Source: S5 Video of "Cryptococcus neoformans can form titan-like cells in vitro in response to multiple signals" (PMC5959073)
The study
The authors look for culture conditions that affect the cell size of this encapsulated pathogenic yeast, study the factors involved, and test how yeast cells of different size and culture history interact with macrophages.

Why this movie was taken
It is one of three movies of RAW264.7 mouse macrophage-like cells with yeast, differing in how the yeast were prepared. Here the yeast are of regular size, grown overnight in TCM (diluted Sabouraud, serum, azide, pH 7.3) inoculated at 10^6 cells/mL, at 37°C with 5% CO2. The methods describe adding yeast to macrophages with the capsule-binding antibody 18B7 as opsonin, and filming at 37°C and 5% CO2. The strain is not stated for this movie (probably H99). Single panel, transmitted light, greyscale, no fluorescent marker visible in the frames supplied. The printed clock runs from 00:04:31 to 00:54:31, read as h:min:s since the start of the assay; 101 frames, so about 30 s apart. Scale bar 50 µm. The caption mentions an arrow; none is visible in the first or last frame.

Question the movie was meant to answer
How do macrophages and regular-size yeast from TCM interact over time, and are any yeast taken up?

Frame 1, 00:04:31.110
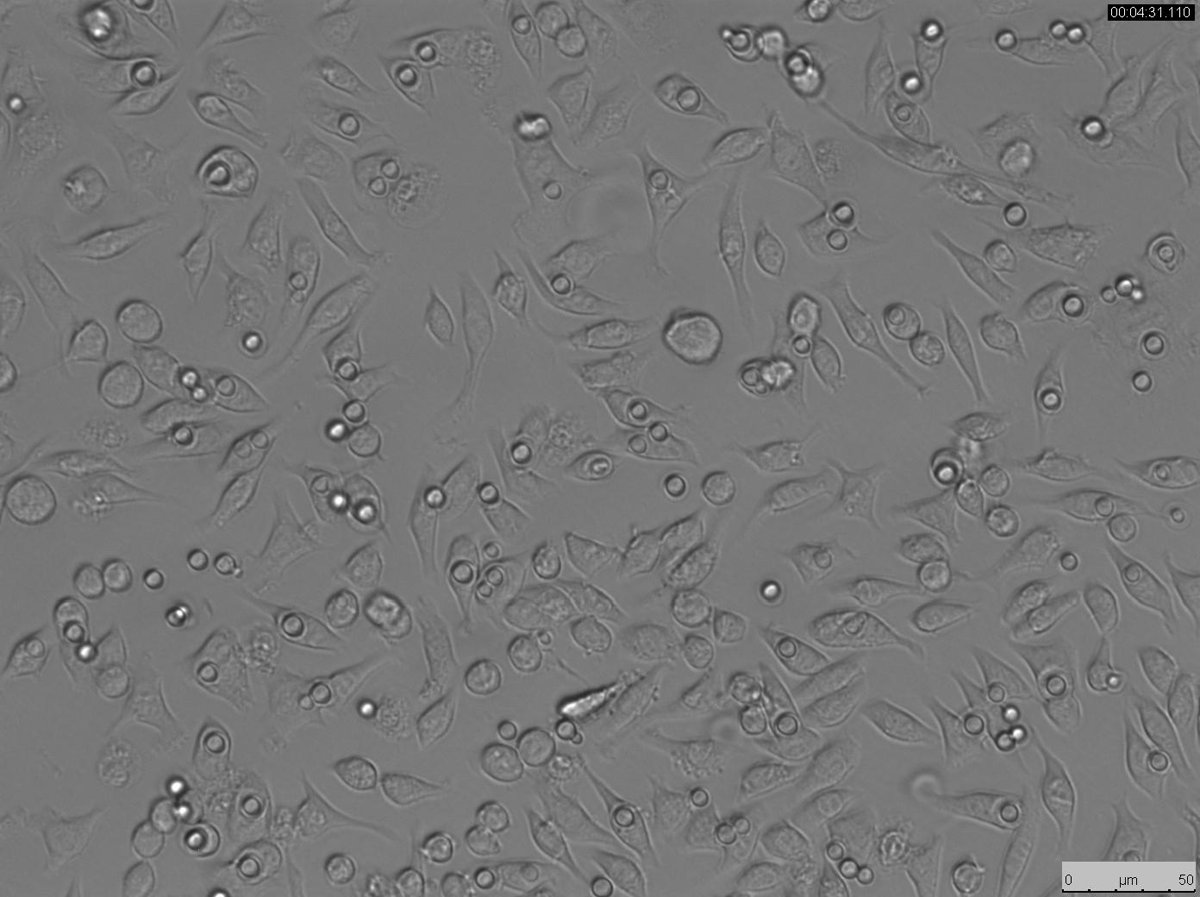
This is a meeting between a phagocyte and an encapsulated fungus. RAW264.7 macrophages adhere, extend actin-driven protrusions and engulf particles their receptors recognise. The polysaccharide capsule of *Cryptococcus*, invisible here without a stain or negative contrast, normally hides the wall and resists uptake. Antibody 18B7 binds that capsule and should offer its Fc end to macrophage Fcγ receptors, which in other work trigger actin assembly and closure of a membrane cup around the yeast. The experiment asks whether regular-size TCM-grown yeast, small enough to fit inside a macrophage, are captured and internalised over the next 50 minutes.

At four and a half minutes, contact is already widespread. Most macrophages are spread as spindles or polygons, while others are round, either loosely attached or perhaps dividing. The yeast, refractile rings mostly 7–8 µm across at their outer edge, include free cells lying between macrophages, a few with a smaller attached cell that is probably a bud, and many within macrophage outlines. Some of the latter sit in what looks like a vacuole, suggesting early uptake, possibly begun before filming. One focal plane cannot separate a yeast inside from one lying on top, so the free yeast with macrophages nearby will give the clearest test of new capture.

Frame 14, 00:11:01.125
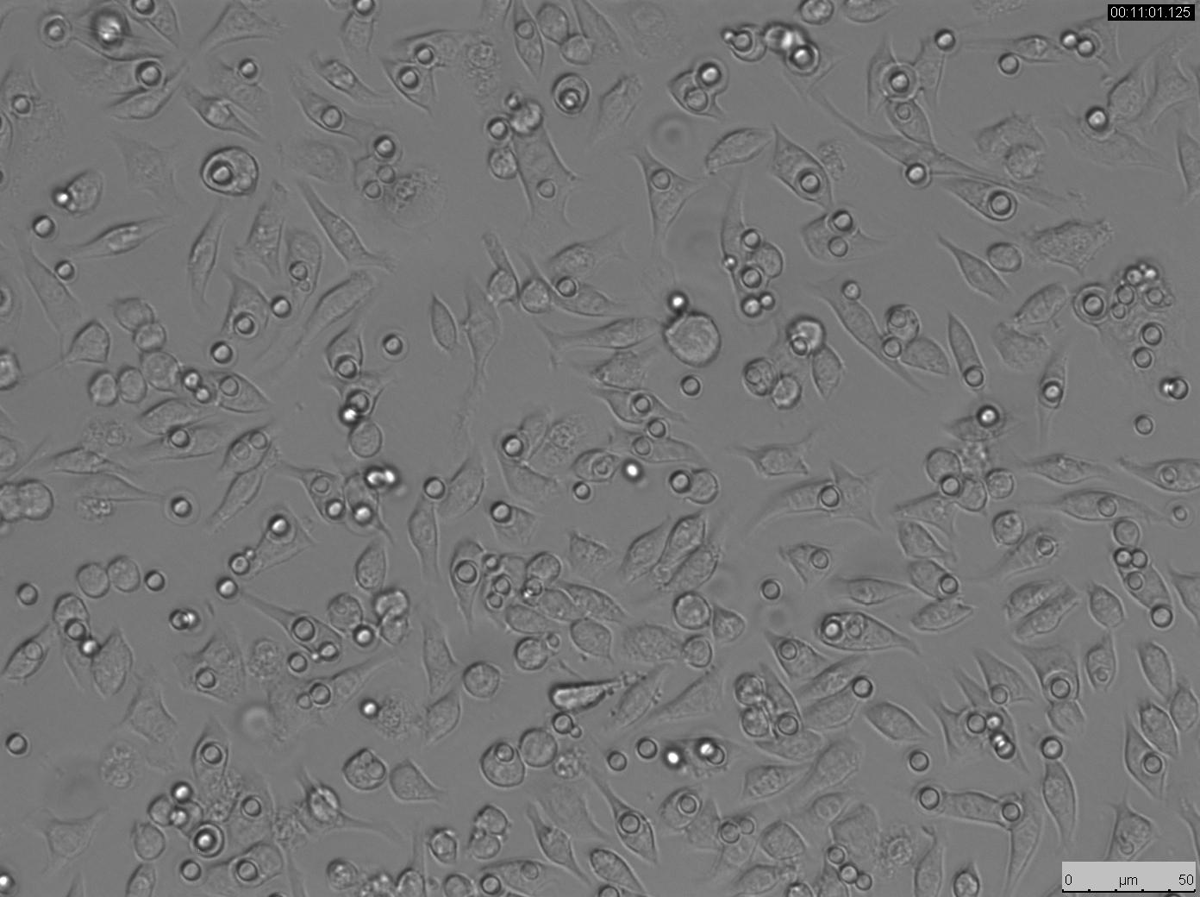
Yeast are still reaching the macrophage layer, so prey supply probably helps set the pace of contact. *Cryptococcus* is non-motile, and out-of-focus bright spots sharpen into rings among the macrophages over a minute or so, as expected for yeast sinking through the medium.

One arrival gives a clear test of new capture. It lands beside the tail of a spindle-shaped macrophage, stays there for several minutes, and by eleven minutes lies within the cell's shortened, blunter end. The macrophage has evidently bound it and may be enclosing it, probably through Fcγ receptors engaging 18B7 on the capsule and driving local actin assembly. Complete internalisation is not established: many other newcomers lie on or against macrophages, and overlap alone cannot separate binding from uptake.

At least two large, round macrophages have each become paired smaller cells, so some of the round cells noted earlier were indeed dividing. The population is still proliferating while it meets the fungus.

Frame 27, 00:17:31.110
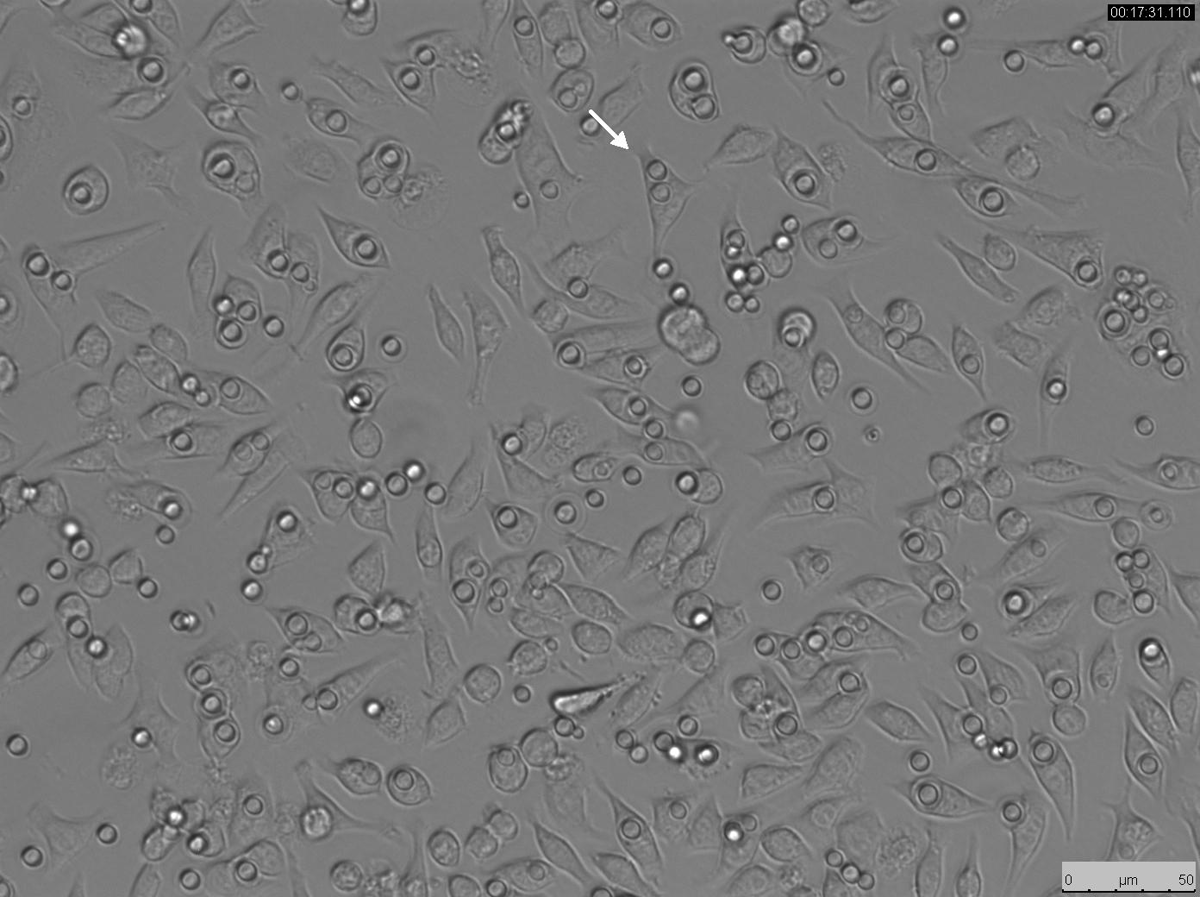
An arrow-marked macrophage gives the clearest capture so far. At twelve minutes a newly settled yeast rests just outside its upper edge, while another ring, probably an earlier meal, already lies inside. Over the next three or four minutes the newcomer moves into the cell's narrow end. By seventeen and a half minutes both yeasts lie in line within a narrower cell, and the outline appears to pass around the newcomer. A yeast cannot crawl, so the macrophage probably drew it in through membrane advance and actomyosin contraction after Fcγ receptor binding. Internalisation is likely, and one prior yeast did not prevent a second capture.

Nearby, a large round macrophage furrows into two lobes during the last minute or so, evidently cytokinesis. A yeast has stayed at its rim throughout without being enclosed. This fits the reduced phagocytosis reported for mitotic macrophages elsewhere, but one cell cannot establish it.

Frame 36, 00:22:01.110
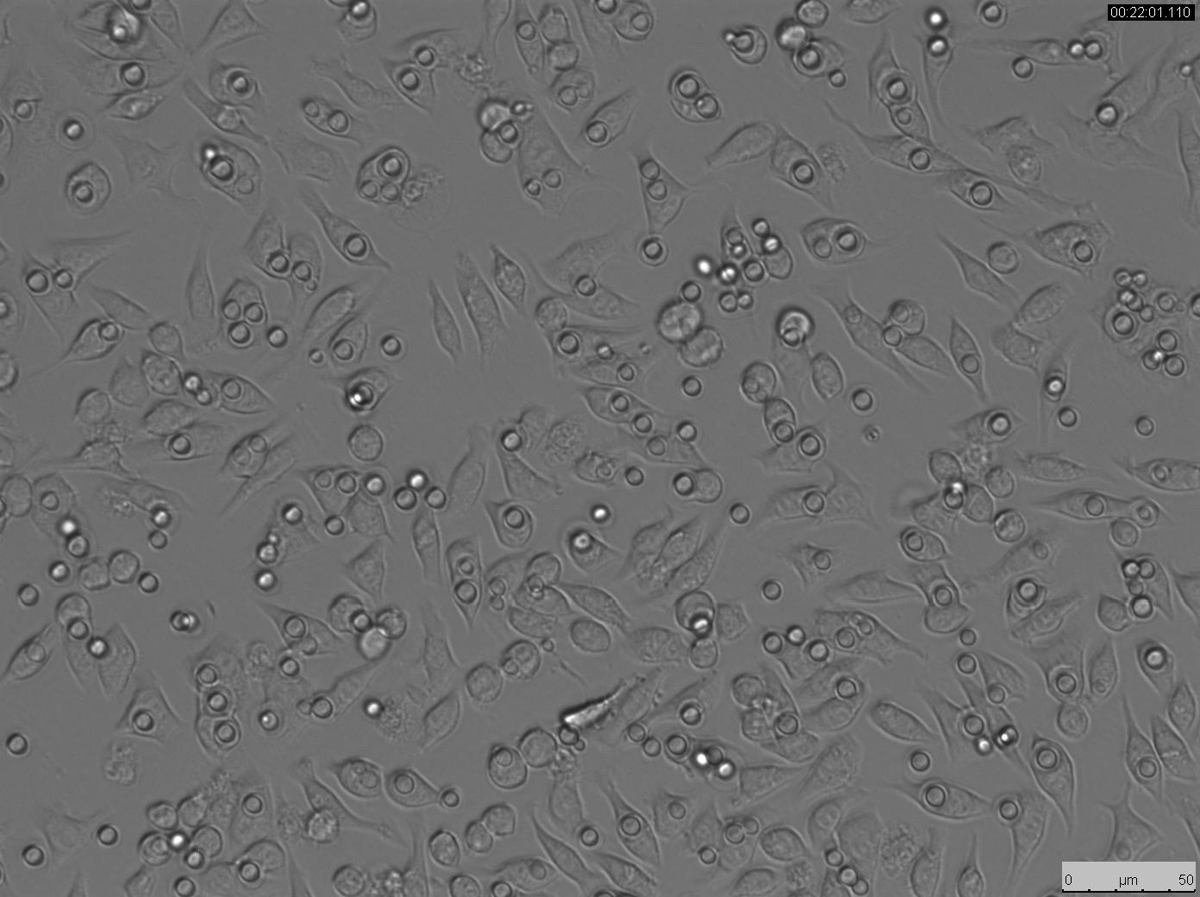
The marked macrophage, already holding two yeasts, now wraps and hauls in a third. This yeast has lain at the tip of the cell's thin tail. From about 18.5 minutes fine membrane processes reach past it, and by 20.5 minutes a thin outline surrounds it on all sides, about 6 µm from its centre, which free yeasts lack. The yeast barely moves for about two minutes, then travels most of roughly 8 µm toward the cell body as the tail shortens. A yeast next to it stays behind against the dividing cell, so fluid flow is an unlikely cause. The macrophage has probably spread actin-driven membrane around the antibody-coated capsule and then pulled by actomyosin contraction; the gap between ring and yeast may be capsule. One focal plane cannot show that the membrane has sealed. The first two yeasts keep their places in line, which supports stable retention.

To the right of the dividing pair, a small macrophage's outline extends around a yeast that had lain at its lower edge, another likely capture.

The dividing macrophage has resolved into two rounded, still-touching daughters. The yeast beside them remains unenclosed, so the upper daughter has not yet visibly resumed uptake.

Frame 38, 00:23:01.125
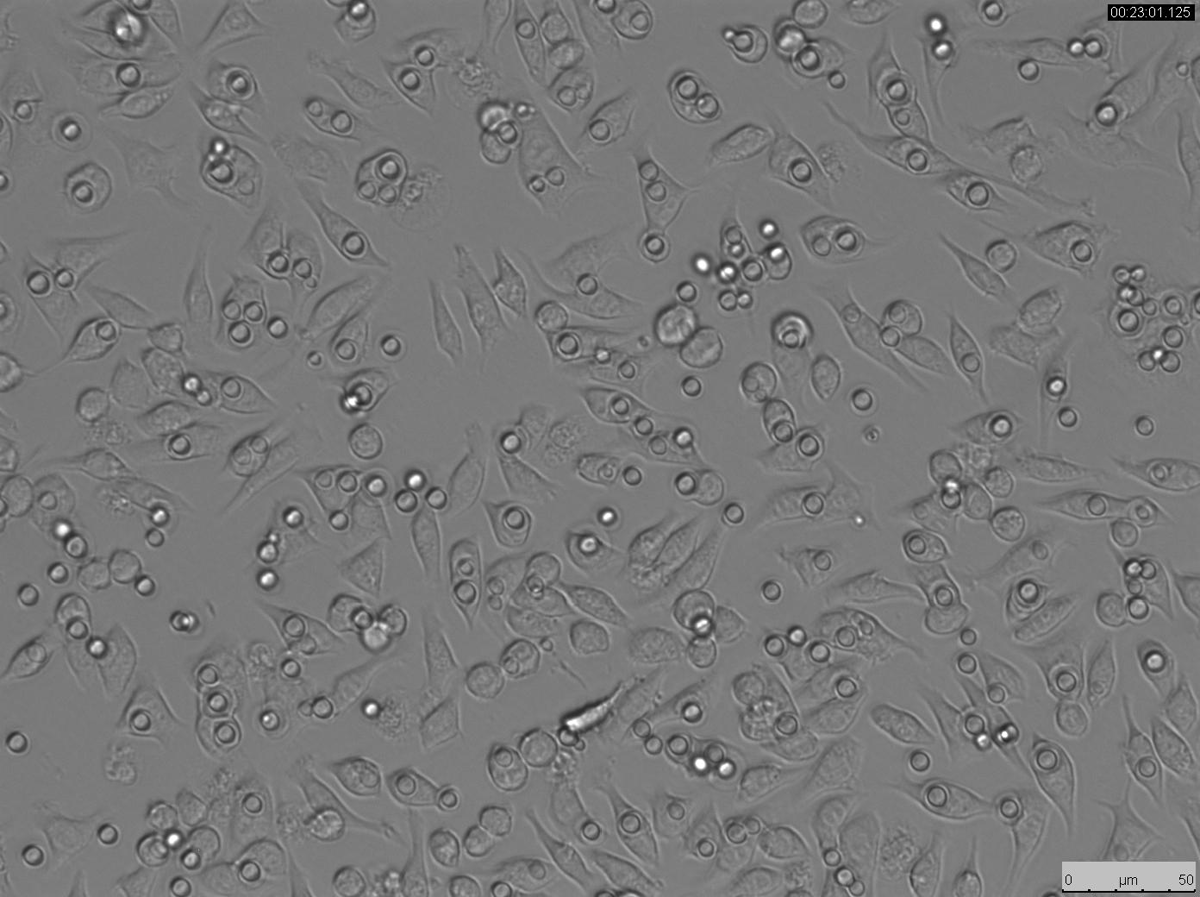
The macrophages are now mostly holding yeast, and the pulling goes on slowly. In the marked cell, the third yeast moves another 2 µm up the tail in this minute, about the same pace as before, while the two earlier yeasts keep their places. The thin outline around it is complete and joins the tail on both sides, so the membrane appears to have spread around the yeast before the haul rather than after it. It is still at the outer end, and sealing remains unproven.

Below the dividing pair, a yeast on the upper edge of another macrophage shifts about 3 µm inward while nearby free yeasts barely move. This fits local cell-driven traction on a bound capsule, but the yeast could still be riding on top.

The two daughters stay round and in contact. The unenclosed yeast shifts slightly with the upper one, suggesting that it is stuck to its surface. If so, binding is possible here without engulfment, and the delay lies in the later, actin-dependent step; in peritoneal macrophages, actin inhibitors likewise leave *Cryptococcus* attached but not internalised (PMC3931709).

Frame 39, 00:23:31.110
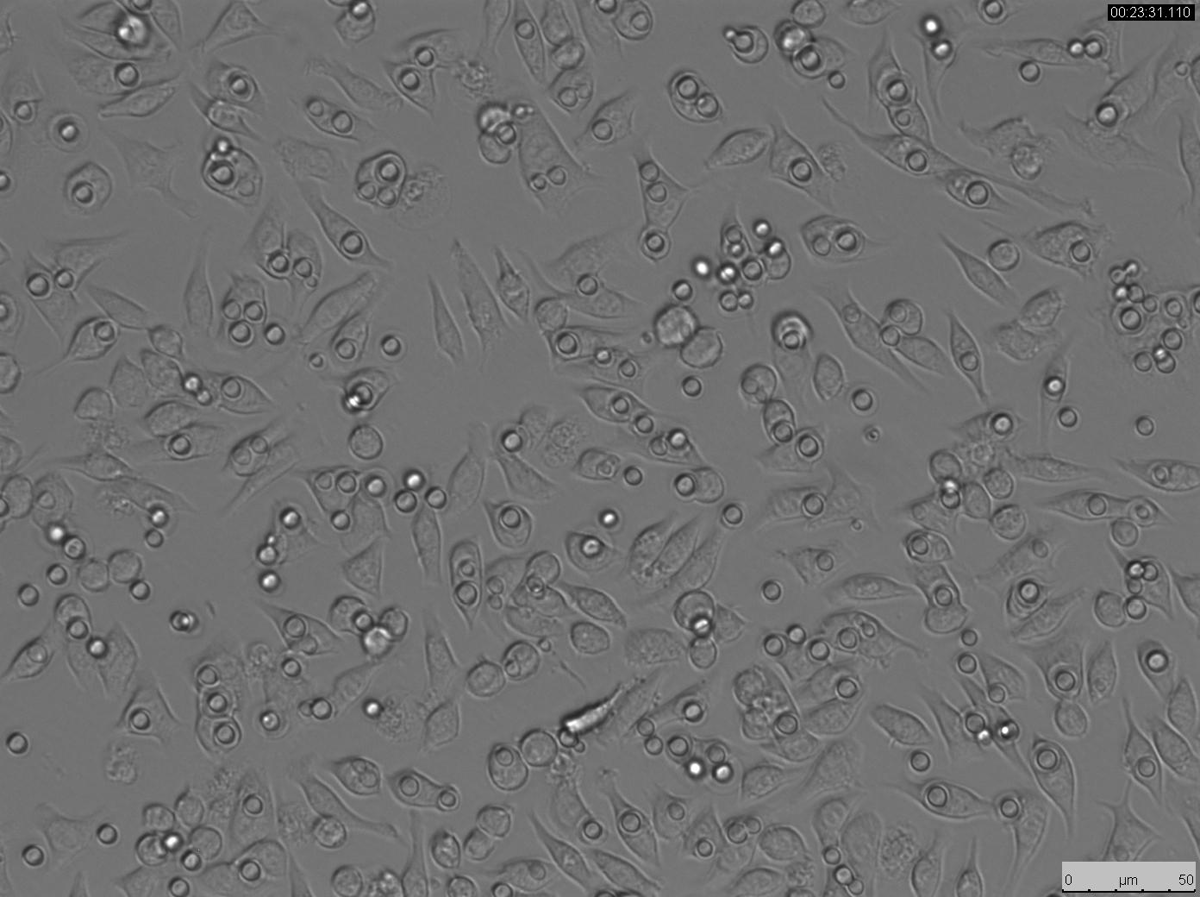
Capture advances in small steps in these 30 seconds. In the marked cell, the two earlier yeasts stay in line while the third, ringed by its thin membrane outline, moves about 1 µm more toward them at the same slow pace. The haul is therefore continuous, as expected for sustained actomyosin contraction on a firm attachment.

Below the dividing pair, the edge yeast moves about 2 µm further inward and curved outlines begin to appear around it within the macrophage, next to an earlier yeast. This favours a forming cup over a yeast merely resting on top, although the yeast is still bright and may sit high in the cell.

Loosely placed yeasts also move. The unenclosed yeast beside the upper daughter slips 1–2 µm along its edge while that daughter barely moves. This weakens my earlier suggestion that it was stuck firmly to the cell surface; it may be loosely tethered or simply resting there. Several other loose yeasts also shift a few micrometres, so fluid drift acts on unattached cells. The daughters are still round, giving no sign that uptake has resumed.

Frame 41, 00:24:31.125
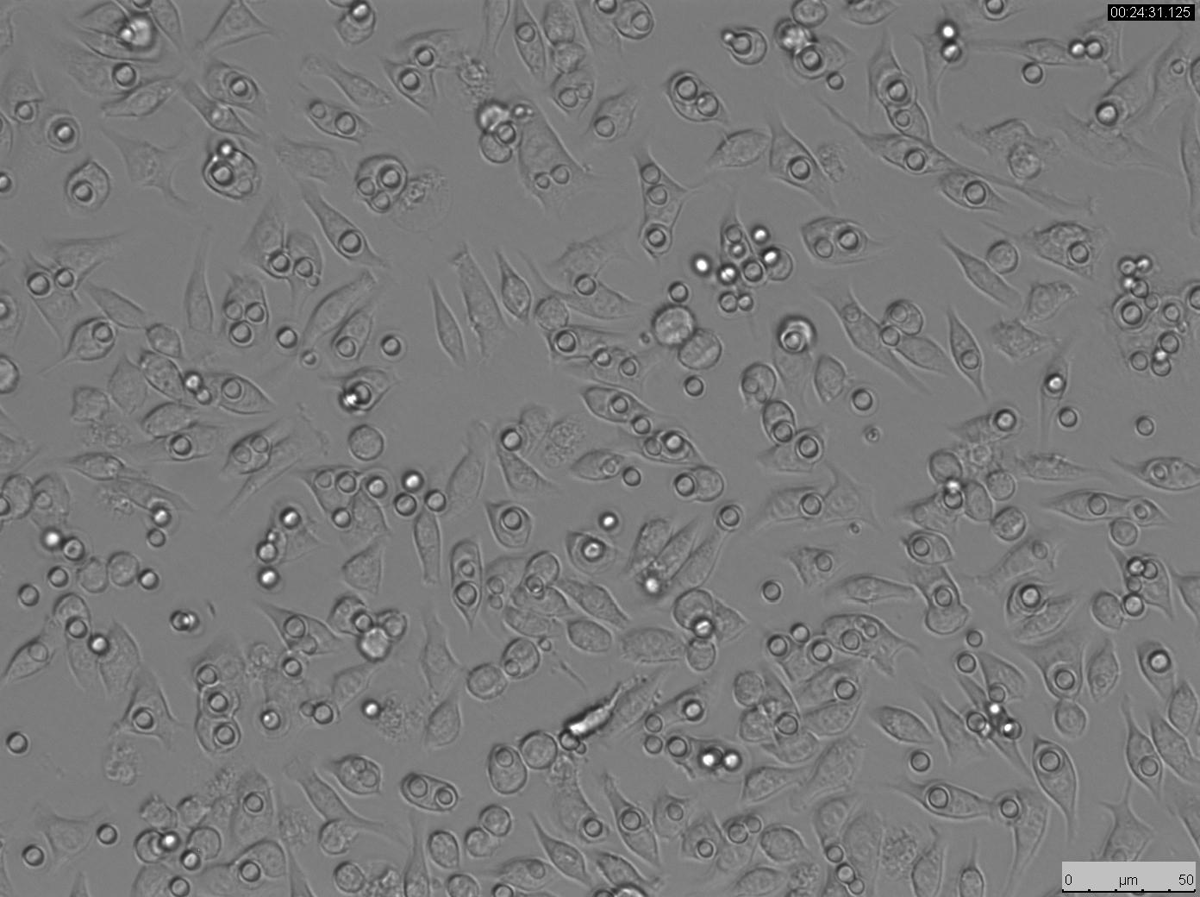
The macrophages keep drawing bound yeast inward. In the marked cell, the third yeast moves another 2 µm or so toward the two earlier yeasts, shared between both half minutes, as the tail broadens around it. A pointed tip of membrane now extends beyond the yeast, so the cell's edge has passed it. This strengthens the case for enclosure, although sealing is still unproven.

Below the dividing pair, the edge yeast shifts about 2 µm further and is now ringed by curved outlines within the macrophage, beside the earlier yeast. It is still bright, so it probably sits high, but uptake is now likelier than riding on top.

Near the lower edge of the field, an elongated macrophage with a yeast at one tip shortens into an oval whose outline now appears to surround both its yeasts. They end about 3–4 µm closer together, so the cell is probably retracting around its cargo.

New prey still arrives: a bright yeast appears beside three spindle-shaped macrophages. The daughters remain round, without visible uptake.

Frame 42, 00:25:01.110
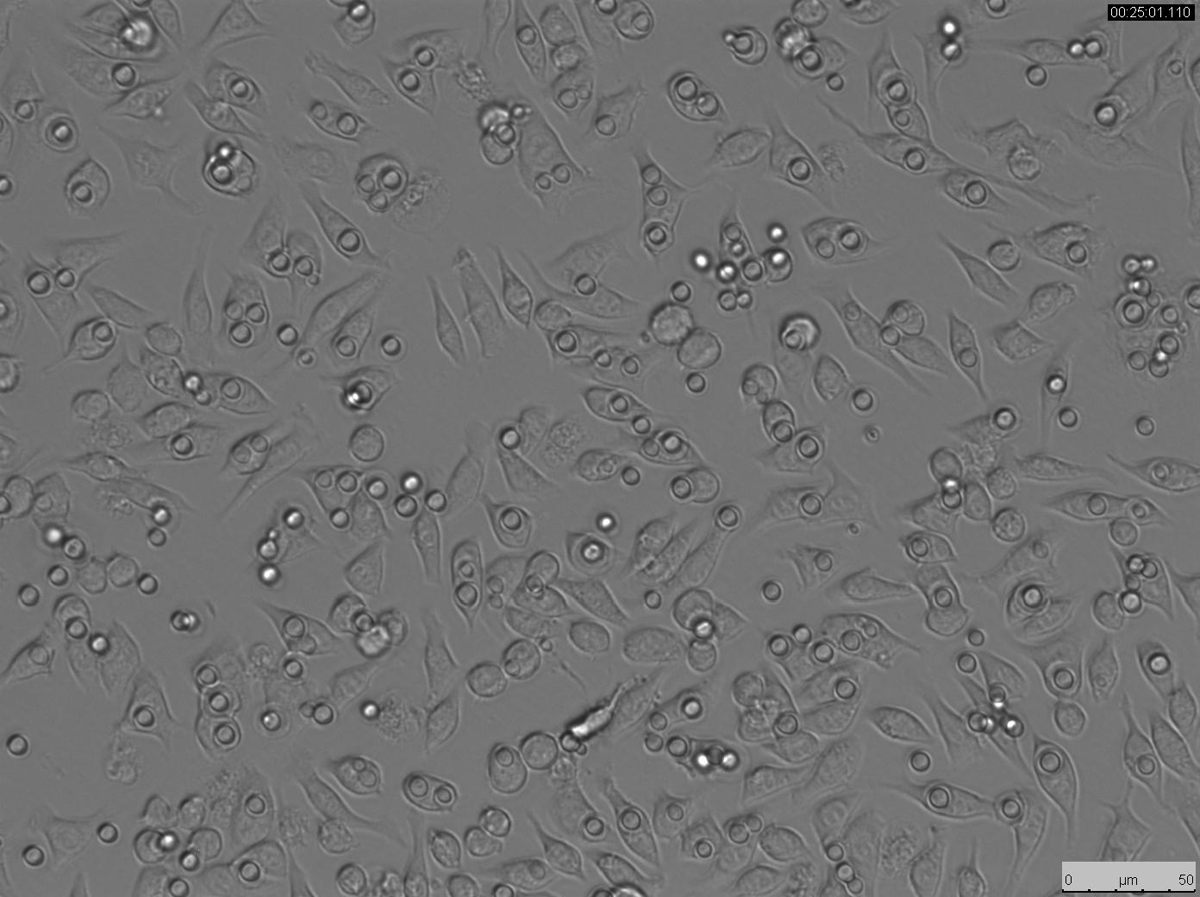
Prey delivery is the main activity over this half minute, while macrophages that already hold yeast mostly keep it in place or ease it inward. The bright arrival beside the three spindle-shaped macrophages has sharpened into a dark ring, so it has sunk to about the level of the cells. It lies a few micrometres beyond their ends, about 6 µm from where it first appeared. It therefore still has no clear contact with a macrophage. Capture will need a protrusion to reach it, because this fungus cannot crawl. In the cluster to the upper right of the daughters, one out-of-focus yeast shifts about 6 µm; its nearest bright neighbour moves about 3 µm the same way and the rest barely move, which fits loose drift better than pulling by a macrophage.

The oval macrophage near the lower edge keeps its compact shape around both yeasts, so its shortening has held. Below the daughters, the edge yeast stays within its curved outlines, next to the earlier one. Elsewhere, a small pointed macrophage rounds up as one tip retracts, but the free yeast beside it stays put, so shape change alone is not capture. The daughters remain round.

